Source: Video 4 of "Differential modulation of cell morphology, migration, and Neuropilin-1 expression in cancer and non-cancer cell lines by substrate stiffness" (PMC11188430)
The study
The authors culture human tumoral and non-tumoral cell lines on polyacrylamide hydrogels coated with poly-L-lysine, at 0.15 kPa (soft), 3.43 kPa (like normal prostate or cervical tissue) or 80 kPa (like tumour), and compare cell shape, migration and expression of the receptor neuropilin-1.

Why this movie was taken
It belongs to a set (Videos 1-6) covering normal prostate epithelial cells (HPrEC) and metastatic prostate cancer cells (PC-3) on the three gels. The file has no caption. From the file order it is most likely a PC-3 cell on the 0.15 kPa gel; the cell line and especially the stiffness are inferred, and 3.43 kPa is possible. Label-free phase contrast, single panel, no fluorescent marker. Cells were filmed after 48 h on the gel, one image every 20 s for 2 h 30 min, which fits the 450 frames. No clock or scale bar is visible.

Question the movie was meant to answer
How do the cell's outline and surface behave over time on this substrate, what kinds of protrusion, if any, does it make, and does the cell change position?

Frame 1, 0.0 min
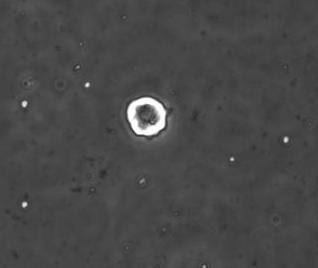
A single human cell, most likely a metastatic PC-3 prostate cancer cell, sits alone on what is probably the softest gel. Such a cell sets its shape by balancing three things: an actomyosin cortex that pulls the surface inward, actin polymerisation that pushes membrane outward, and adhesions that anchor it. On stiff supports, integrin adhesions typically mature under load and let cells flatten and crawl. A very soft gel yields under traction, so adhesions tend to stay small and cortical tension wins. Poly-L-lysine adds a further limit, since it holds cells by charge rather than as an integrin ligand, although adsorbed or secreted matrix may supply some. The movie asks what the surface does under these conditions, and whether the cell travels.

After 48 h on the gel, the cell has not spread: it stands tall and nearly spherical, which gives the intense phase halo around its darker, granular interior. It has no lamella, tail or obvious front. Its contour is slightly scalloped, with a small knob on one flank and another at the lower margin; these could be small blebs, short actin-based protrusions or attached debris, and only their dynamics can tell. Rounding also occurs in mitosis or dying cells, so one frame cannot prove that the soft gel causes it.

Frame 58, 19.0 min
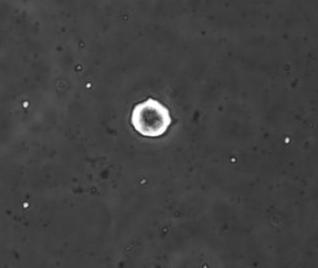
The cell is alive and mechanically active but stays rounded: its surface repeatedly pushes out at different sites and recovers, with no lasting front. Its lower margin put out a thin, dark spur by 2.0 min, then a stubby protrusion about a sixth of a cell diameter long that was absorbed by about 5 min, so the small knob there was dynamic membrane, not debris. A fine spike stood on the upper shoulder around 4 min, and a dark, triangular fan about a third of a diameter long stood on one flank from 7.0 to about 8 min. A corner formed elsewhere around 16 min, and a peak now rises from another side.

The spike and the fan each lasted only about a minute, the lower protrusions about three in all. Blebs expand within 10–30 s and retract over 1–2 min in other cells [PMC4632591], so the timing suits them, but a pointed spike and a thin fan look more like brief actin-driven protrusions; the blunter bumps could be either. Defocus around 9–13 min could hide small ones. A dark knob persists on the flank where the fan stood, so attached debris or a tether remains possible.

Relative to nearby particles, the cell shifted less than a tenth of its diameter, so this activity has produced no clear migration.

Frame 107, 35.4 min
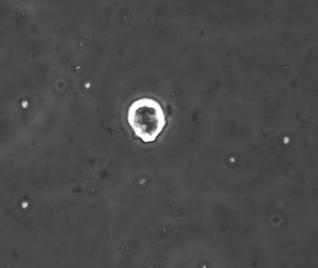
The cell now concentrates its surface activity on one side and deforms as a whole, rather than only at small spots. The peak seen at 19 min was gone within about 3 min, and the cell stayed nearly round until 30 min. From 31.0 min its lower margin pushed out, forming a two-pronged protrusion about a quarter of a cell diameter long by 32.7 min and slightly longer at 33 min. By 35.4 min the prongs had gone, leaving a broad cone, with the body and its granular interior slightly elongated along the same axis.

A similar site protruded at 2–4 min, so the cortex may be weaker or more actin-rich there. The prongs could be two neighbouring blebs, but a fork with dark tips that takes about two minutes to grow fits actin-driven protrusion better; without an actin marker this stays open. The cone probably forms as cortical tension draws the prongs in and cytoplasm fills their base.

The body has shifted about a tenth of a diameter sideways, not toward the cone, so this polarity has not yet produced directed migration. The dark flank knob has been widening since about 34 min, which suits a growing part of the cell surface better than loose debris.

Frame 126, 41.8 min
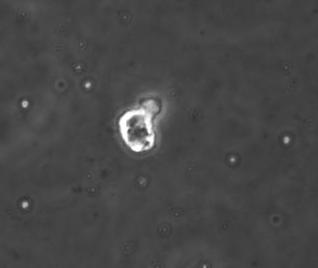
The cell has switched from small surface bumps to very large protrusions, with its cytoplasm shifting along with the surface. The flank knob opened into a thin, dark-edged bulge by 36.4 min, which spread along the flank, filled and became a broad lobe by 38.8 min, stretching the cell to roughly 1.4 times its earlier length. The lobe was pale, with few granules, as fluid cytoplasm entered it first. That growth took about two and a half minutes, far slower than the 10–30 s of a single bleb in other cells [PMC4632591], so successive blebs or actin-driven extension behind a thin leading sheet fit better than one bleb. At 39.1 min a rounded knob then sprang from the lobe's side within one 20 s interval, which does suit a bleb.

By 40.8 min the lobe was shorter, blunter and held granular cytoplasm; cortical actomyosin had probably contracted. A rounded, pale bleb with a narrower neck now projects on the same side, suggesting a weak patch of cortex there.

The earlier cone was absorbed, and the main body now lies about a third of a diameter away from the bleb. Recoil or weak anchoring could explain this; one shift does not establish migration. Early apoptosis can also bleb, so it remains possible.

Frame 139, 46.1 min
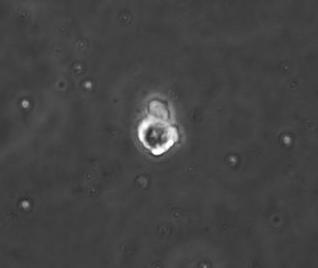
The cell keeps reusing one weak patch of cortex, cycling it through expansion and contraction. The pale bleb fills and is drawn into a thick, bright cone by 43.1 min, then a pale, rounded lobe stands at the same site by 44.1 min. Retraction within about a minute suits cortical actomyosin reassembling under the membrane, then failing there again. The lobe lengthens by 45.4 min and briefly ends in a thin, dark point, so local actin polymerisation or a membrane tether may also contribute.

The opposite shoulder is pulled into a corner, which carries a fine spike at 44.1 min that is gone by 44.8 min. It could be a filopodium, or a retraction fibre still holding the gel.

Between 45.4 and 46.1 min the body jumps about two-fifths of a diameter sideways, most of it within one 20 s interval while nearby particles stay still. The lobe moves less, so the cell pivots beneath it; a new small bulge appears on the flank. Such a sudden swing, toward the side carrying the lobe, probably reflects a released weak anchor rather than steady crawling, although a push from moving medium cannot be excluded. It supports the weak anchoring suggested earlier.

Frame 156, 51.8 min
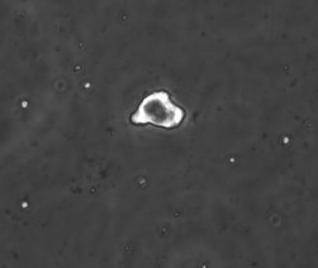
The cell now pulls its body toward its own protrusion. The lobe thins to a narrow, dark-tipped spike by 48.8 min and a short nub by 49.8 min, but its tip hardly moves relative to nearby particles. Instead the body advances about a quarter of a diameter per minute from 48.8 min, ending roughly where the lobe had been. The tip was probably stuck to the gel or matrix, and actomyosin contraction along the lobe hauled the cell in. This qualifies the weak anchoring I stressed: at least one contact held under load, and the movement was steady rather than a sudden release.

Meanwhile a thin flank bleb swells and subsides around 47–48 min, and small bumps ring the cell at 49.8 min. By 51.8 min the body has stretched across its direction of travel, with a stubby foot at one end, a broad lobe at the other and a bump between. These competing protrusions suggest polarity has been lost or is being reset. Reabsorption and coordinated reshaping argue against apoptosis, without excluding it.

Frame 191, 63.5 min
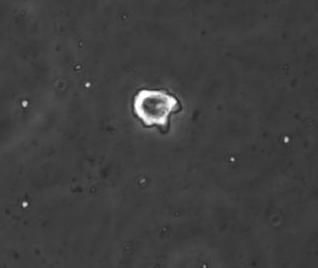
The cell has stopped travelling and redistributes its protrusions, first around its whole edge and then back to one side. By 53.8 min it has drawn in the foot and broad lobe, probably by cortical contraction. It then becomes a five-cornered shape at 55.8 min and loses those points by 57.5 min. This supports the polarity reset I suggested.

At 59.5 min the surface turns knobbly, and a rounded, pale protrusion on one flank looks like a bleb. By 61.5 min a fine spike has formed higher on that flank, and by 63.5 min two short, dark-edged projections flank a concave margin. Their low brightness suggests they are thin; tapered tips fit actin-driven protrusion, but partly collapsed blebs remain possible. The inward curve could be tension between two anchored points.

The body ends only a tenth to a fifth of a diameter from its 51.8 min position, slightly away from these projections, so they have not pulled it forward.

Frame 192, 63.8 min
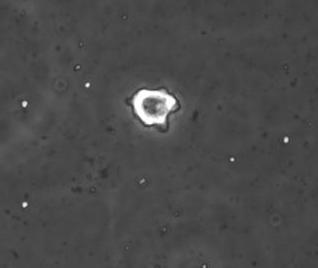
The cell starts a new protrusion opposite its two existing projections, so its surface activity is again spread around the edge. Within one 20 s imaging interval, a small dark knob, roughly an eighth of a cell diameter long, has appeared on a flank that was smooth at 63.5 min, and a low bump has risen on the upper shoulder. Bleb expansion typically takes tens of seconds or less, so this speed suits a small pressure-driven bleb, but fast actin polymerisation could also make a knob this short. Its narrow, dark form does not settle the matter.

The two older projections persist around their concave margin, the lower one slightly blunter. Their survival fits the anchored points I suggested, though 20 s is too short to test that. The body stays almost in place. Contrast shifted slightly between these frames, so only the new knob is a secure change; the one-sided arrangement at 63.5 min was not exclusive for long.

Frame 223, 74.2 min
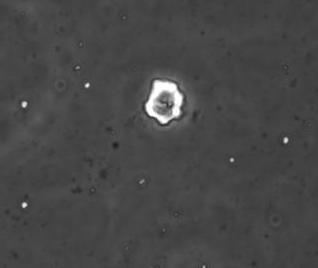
The cell again pulls its body toward a protrusion that stays put. The upper of the two older projections was drawn in to a low corner by about 65.5 min, but from about 66 min a small dark knob regrew at that place and became a rounded, necked, bleb-like protrusion by 68 min. From 67.1 to about 72 min its tip holds nearly the same position relative to nearby particles, while the rest of the cell reshapes around it. By 68.8 min a broad, pale protrusion has formed on the opposite flank, stretching the cell between the two sides. That protrusion becomes bright and blunt by 70.8 min and is then absorbed, as actomyosin contraction at a rear would do.

The body next advances about two-fifths of a diameter between 70.8 and 74.2 min and covers the tip's site. As at 49–52 min, this suggests a contact strong enough to bear load, and regrowth at the same place may mean that a patch of membrane stayed attached there. The dark knob seen at 63.8 min was gone by 65.5 min. The lower projection's tip swings widely, so it was probably not anchored.

Net displacement since 63.8 min is only about a third of a diameter, because the body first drifted backward. The cell ends compact and scalloped, without a stable front.

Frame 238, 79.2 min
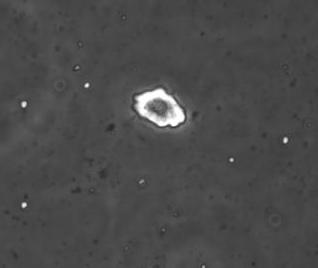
The cell keeps probing from one side, then stretches as a whole. By 74.8 min it has put out a thin, dark, forked projection about a third of a diameter long. By 75.8 min a thick, bright cone stands at about that site, and a pale, pointed protrusion has appeared higher on the flank. The latter is almost gone a minute later. Another thin, dark protrusion at 77.5 min becomes a bright lobe by 78.2 min. In both cases cytoplasm has probably flowed in behind a thin leading extension; the forked, jagged edges favour actin-driven protrusion over smooth blebs, although collapsing blebs remain possible.

As that lobe thickens, a corner with a frayed edge grows from the opposite flank, and the cell lengthens to roughly 1.5 times its width. Two weak attachments might hold the ends, but none is visible.

The body moves briefly toward the first projections, then back and sideways, for a net shift of about a fifth of a diameter. Unlike the pulls at 49–52 and 71–74 min, these protrusions have not produced sustained advance, and the two active ends leave no clear front.

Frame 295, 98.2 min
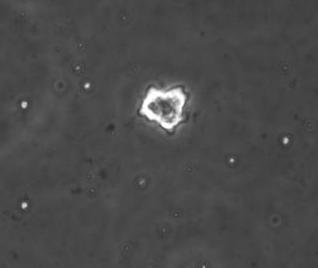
The cell now makes larger protrusions on several sides but still gains almost no ground. By 82.2 min it has lost its stretched shape and carries a broad, pale, ragged-edged sheet on one flank, which shrinks to a small knob by 85.5 min. A round knob on the lower margin extends by 86.2 min into a pale, dark-edged foot, which broadens and swings sideways. At 89.2 min a rounded, pale lobe swells from the foot's tip within one 20 s interval, as a bleb would, reaching about half a diameter from the body. Cytoplasm fills it over the next minute, so at 90 min the cell is nearly twice as long as wide.

The lobe is drawn in by 91.9 min without hauling the body after it, so it probably lacked a load-bearing contact. A pale lobe persists on that flank from 92.5 min, and by 94.9 min three pale, dark-edged lobes extend from the upper margin and both flanks. Lasting over two minutes, the flank lobe is more likely actin-supported or repeatedly refilled than a single bleb. By 98.2 min they have shortened into corners of a star-shaped cell, probably through cortical contraction. The interior looks clearer, so the cell may be slightly flatter, although focus also shifted.

The body wandered about a fifth of a diameter and ended roughly a tenth away, as expected if competing protrusions leave no dominant front.

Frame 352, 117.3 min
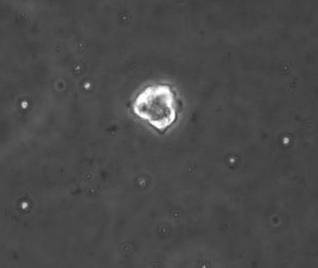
The cell repeatedly pulls itself back to a compact shape and then breaks symmetry somewhere new, so its polarity keeps resetting. By 101.6 min the star's corners have shrunk to small knobs on a nearly round body, probably through cortical contraction. Any flattening I suggested at 98.2 min was therefore brief.

One flank then puts out a jagged protrusion at 102–103 min, and beside it a pale, necked lobe grows from the lower margin, about a third of a diameter long at 104.6 min and nearly half at 105.6 min. Its growth over two minutes, uneven edge and entering granules suit actin-supported or successive protrusion better than one bleb, which expands in 10–30 s in other cells [PMC4632591]. It is absorbed by 107.6 min, as two ragged projections form on the opposite flank. Those also go, and at 110.9 min the cell is stretched across their direction to about 1.6 times its width. At 114.3 min it is lobed and waisted, then compact again by 117.3 min.

The pointed lower end stays nearly in place over the last three minutes while the opposite end draws in, so it may be weakly anchored. Net displacement is only about a fifth of a diameter. Protrusion is vigorous, but without a lasting front or sustained grip it yields little travel.

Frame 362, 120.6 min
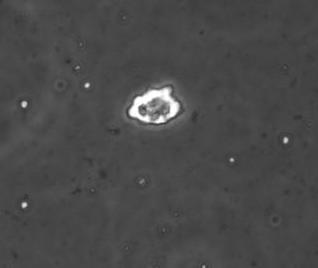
The cell swaps its long axis by drawing in its lower end and pushing out its two flanks, while staying in place. The pointed lower end withdraws steadily by about a fifth of a diameter until 119.6 min, so my suggestion that it was anchored no longer holds, unless a weak contact gave way gradually. Cortical contraction there probably pushes cytoplasm toward the flanks. They lengthen fastest after 119.9 min, leaving the cell about 1.4 times longer than tall, with blunt tips at both ends.

Meanwhile a small knob on the upper margin grows into a peak by 118.9 min, broadens and hooks sideways by 119.6 min, then shrinks to a short horn. Its angular, skewed outline favours actin-driven protrusion over a smooth bleb, but cannot prove it. The cell's centre moves less than a tenth of a diameter, so neither the protrusion nor the new long axis yields travel. With both flanks extended, the cell still has no single front.

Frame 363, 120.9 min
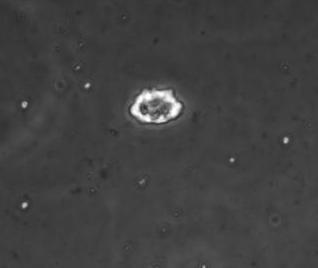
The cell is taking back the horn on its upper margin while keeping both flanks extended. Within one 20 s imaging interval the horn shortens by about a tenth of the cell's height to a low corner. The margin between it and the opposite shoulder flattens, and that shoulder now carries a small, uneven corner of its own. Cortical tension probably drew the horn's cytoplasm back, while the shoulder began a fresh protrusion. The corner's jagged outline fits actin-driven protrusion slightly better than a smooth bleb, but a change in focus between the frames makes such fine edge detail uncertain.

The blunt flank tips persist and the cell's centre moves by no more than a few hundredths of its diameter, so the new long axis holds for now without producing travel. The interval is too short to show whether either flank is anchored, and the cell still has no single front.

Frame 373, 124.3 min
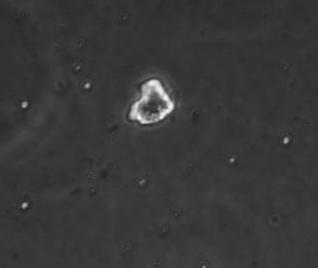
The cell abandons its flank-to-flank axis and builds a new protrusion from near the small corner on its upper shoulder, supporting my suggestion of a fresh protrusion there. The old horn is gone by 121.6 min. The new peak rises gradually, becomes a smooth, necked knob by 123.3 min and widens into a thick lobe by 124.3 min, making the cell about a third taller. A single bleb typically expands within tens of seconds, so this slower growth suits actin-driven extension or cytoplasm pushed in by contraction, although successive blebs could look similar.

One flank tip holds its place until 122.6 min, then withdraws about a sixth of the cell's width. It may have lost a weak contact, allowing cortical contraction to drive cytoplasm elsewhere. The other flank first squares off, rounds up, then puts out a stubby foot as the opposite tip retracts. The cell's centre shifts only about a tenth of a diameter, so polarity is being reset again, with two competing protrusions and no established migration.

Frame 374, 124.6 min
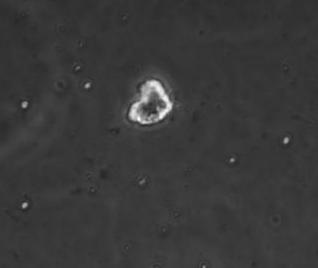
The cell keeps both competing protrusions but rounds them off, as cortical tension probably smooths its outline between them. Within one 20 s imaging interval the foot changes from a squared, angular shape to a fuller, rounder lobe, while its outermost edge stays in about the same place. The notch between foot and upper lobe deepens slightly, and the opposite flank tip draws in by a few hundredths of the cell's width, continuing the withdrawal noted before. Cytoplasm displaced by that contraction may be filling the foot, although local actin assembly could broaden it too.

The upper lobe has stopped lengthening over this interval, and a small dark edge persists at its corner above the notch, perhaps a thin fold or extension. A slight focus change makes such detail uncertain. The cell's centre barely moves, so neither protrusion has pulled it forward, and 20 s is too short to tell whether the foot is anchored.

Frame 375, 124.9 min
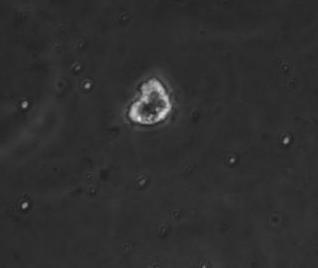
The cell keeps the same two-protrusion shape, with only slight remodelling over this 20 s interval. The upper lobe, which had paused, sharpens from a rounded top into a blunt peak and rises by only a few hundredths of the cell's height. Its edge above the notch becomes more uneven around the small dark corner, which persists and so is more likely a real fold or thin extension. An uneven, slowly changing edge suits local actin assembly or a wrinkling cortex better than a freshly inflating bleb, but focus and contrast also shifted, so this is tentative.

The foot's outer edge stays put, and the small dent beneath it smooths into the lower margin, probably through cortical tension. The opposite flank tip may draw in very slightly further. The cell's centre hardly moves, so neither protrusion is yet pulling it, and the competition between them remains unresolved.

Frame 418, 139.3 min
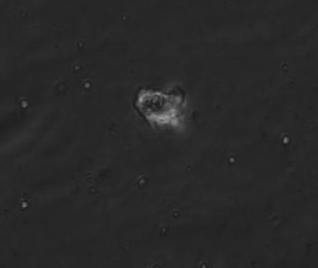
The cell settles its two-way contest by abandoning both protrusions and rebuilding on the flank that had withdrawn. Foot and upper lobe first become the ends of a crescent around a concave margin by 129.6 min, as if tension ran between them. By 132.3 min the margin has filled out, the lobe is a small nub and the foot is partly withdrawn. The foot did not haul the body after it: the body has instead shifted about a fifth of a diameter the other way, so any grip was weak or brief.

Several lobes break out by 134.6 min, and by 137.0 min pale, uneven ones dominate the flank opposite the foot. At 139.3 min pale material still extends from that flank, while the granular interior stays on the foot side, nearly in place. Clearer cytoplasm probably filled the lobes ahead of organelles; repeated blebs or actin-supported lobes could both look like this.

This is a more one-sided layout, but not yet travel. From about 136 min nearby particles lose roughly a third of their contrast as the cell becomes shaded on one side, so its ragged, blurred edge and dimmer halo are at least partly optical and say nothing secure about flattening or lift from the gel.

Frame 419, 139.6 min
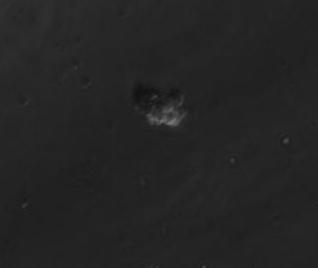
The cell most likely keeps the one-sided layout it had at 139.3 min, with no secure sign of new protrusion, collapse or travel. It occupies nearly the same place, and pale material still extends from the same side. The abrupt darkening of its upper half cannot be read as death, lysis or loss of cytoplasm, because nearby particles lose most of their contrast within the same 20 s. This continues, and greatly worsens, the optical loss that had been building for several minutes.

The lower margin looks jagged, with several apparent small lobes or folds. Under such one-sided shading these could be actin-supported ruffles, shrinking blebs or simply unevenly lit parts of the body, so they do not tell us how the surface is behaving.

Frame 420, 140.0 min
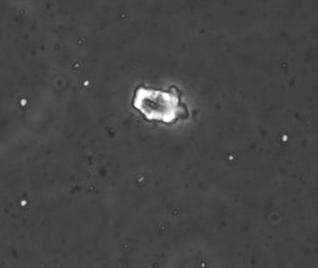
The cell is intact and still thick, and it carries two short, pale lobes on one flank and its adjoining shoulder, with no sign of travel. Normal contrast has returned to cell and particles together, confirming that the darkening was optical, and the strong halo shows that the cell remains tall.

The lower lobe reaches about a fifth of the cell's length, and both lobes have rounded, dark edges and little granular content, so clear cytoplasm has probably entered them ahead of organelles. Blebs fit this smooth form well, though thin actin-supported lobes could look similar. The rest of the margin is angular, perhaps because cortical tension is uneven.

The cell covers nearly the same area as before, and pale lobes already stood on this flank, so these may be what is left of them rather than new growth. The jagged folds seen at 139.6 min were probably shaded parts of the body and lobes, since the margin there is now smooth or gently angular.

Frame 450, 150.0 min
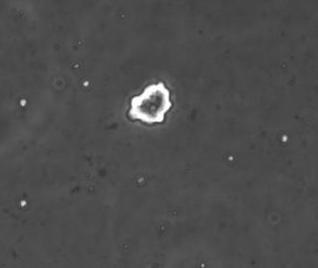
The cell rounds up again and then breaks symmetry mainly on the flank opposite its last protrusions, ending the movie with another polarity reset. The lower pale lobe becomes a bright corner by 141.6 min and is absorbed by 143.3 min, while the upper one thickens and then merges into a nearly round body by 145.0 min. Cortical actomyosin probably drew both in, as retracting blebs would be, though actin-supported lobes could retract similarly.

A fine spike stands on the opposite flank by 145.7 min and has shortened to a corner by 147.0 min, when a rounded, pale knob appears on the other side within one 20 s interval and is absorbed in about a minute. That speed suits a bleb. Lower on the first flank, a thin, dark fringe at 148.7 min becomes a pale, lobed foot by 149.3 min and a blunter one by 150.0 min, while a peak sharpens on top. The foot's thin leading fringe suggests actin-driven protrusion, but a minute is too brief to exclude blebs. The body shifts about a sixth of a diameter toward the foot as the far side draws in, but grip is unproven.

The strong halo shows that the cell remains tall and unspread. Its continued reshaping makes apoptosis unlikely; travel has come in short episodes, without a lasting front.

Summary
A cell that does not spread sets its shape through competition between cortical actomyosin tension, pressure- or actin-driven protrusion, and whatever grip it finds. This cell starts tall and nearly round (0 min) and makes only small, short-lived spikes, fans and bumps for about half an hour. From 31 min it deforms as a whole, and at 36–46 min large lobes push out repeatedly from one flank and retract, probably as cortex fails and reassembles.

Twice, at 49–52 and 71–74 min, the body moves up to a protrusion tip that stays put, as if contraction hauled it toward a temporary anchor. Otherwise it builds protrusions on competing sides, withdraws them and starts elsewhere: it is star-shaped at 98.2 min, two-lobed at 124.6 min, nearly round at 145.0 min and angular again at 150.0 min. No front lasts, and the halo stays strong apart from an optical loss that peaks at 139.6 min, so the cell never clearly spreads. Continued reshaping without fragmentation makes apoptosis unlikely.

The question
The movie answers this partly. The outline and surface behaviour are clear: the cell stays compact but changes continually from round (0 min) to lobed or angular (51.8, 98.2, 124.6, 150.0 min), with no stable lamella or tail. Some rounded knobs appear within 20 s (39.1, 89.2, 147.0 min), as blebs do; single blebs expand in 10–30 s in other cells [PMC4632591]. The largest lobes (36–39, 104–106 min) take two minutes or more, so they need successive blebs or actin support. Thin or forked projections (7.0, 32.7, 74.8 min) and fine spikes (4.0, 44.1, 61.5, 145.7 min) look more actin-driven; without markers the types cannot be firmly separated. Position changes in short episodes: relative to particles, the cell is about two-thirds of a diameter from its start at 75.8 min, half at 98.2 min and a third at 150.0 min, so it wandered and partly returned. One cell of inferred identity and stiffness cannot show what the gel causes, and two other movies of the set contain equally round cells beside elongated or flattened ones.

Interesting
First, protrusion tips held still while the body advanced (49–52, 71–74 min), yet at 88.9–91.9 min a foot swelled into a lobe half a diameter long, filled with cytoplasm and withdrew without moving the body. Grip may therefore be occasional, and may limit travel more than protrusion does. I am moderately sure. Traction force microscopy with labelled paxillin, comparing integrin blockade with altered poly-L-lysine coating, would test this.

Second, activity rose from small bumps to whole-cell deformation after about 31 min: the body's length-to-width ratio was typically 1.05 before and 1.2–1.3 afterward. Rising contractility or a weaker cortex could explain it, as could filming stress or chance. The change is clear, its cause unknown. Many cells imaged with myosin and RhoA reporters, with reduced-light and delayed-start controls, would separate these.

Third, one flank was reused at 36–46 min, and at 66 min a knob regrew where a projection had just been drawn in, whereas later protrusions switched sides, often after the cell rounded. Local cortical memory, or a lingering attachment, erased by global contraction could do this. I am fairly sure of the pattern, but not of the mechanism. Membrane and F-actin markers, with myosin II or Arp2/3 inhibition, could test it and distinguish blebs from actin-driven protrusions.

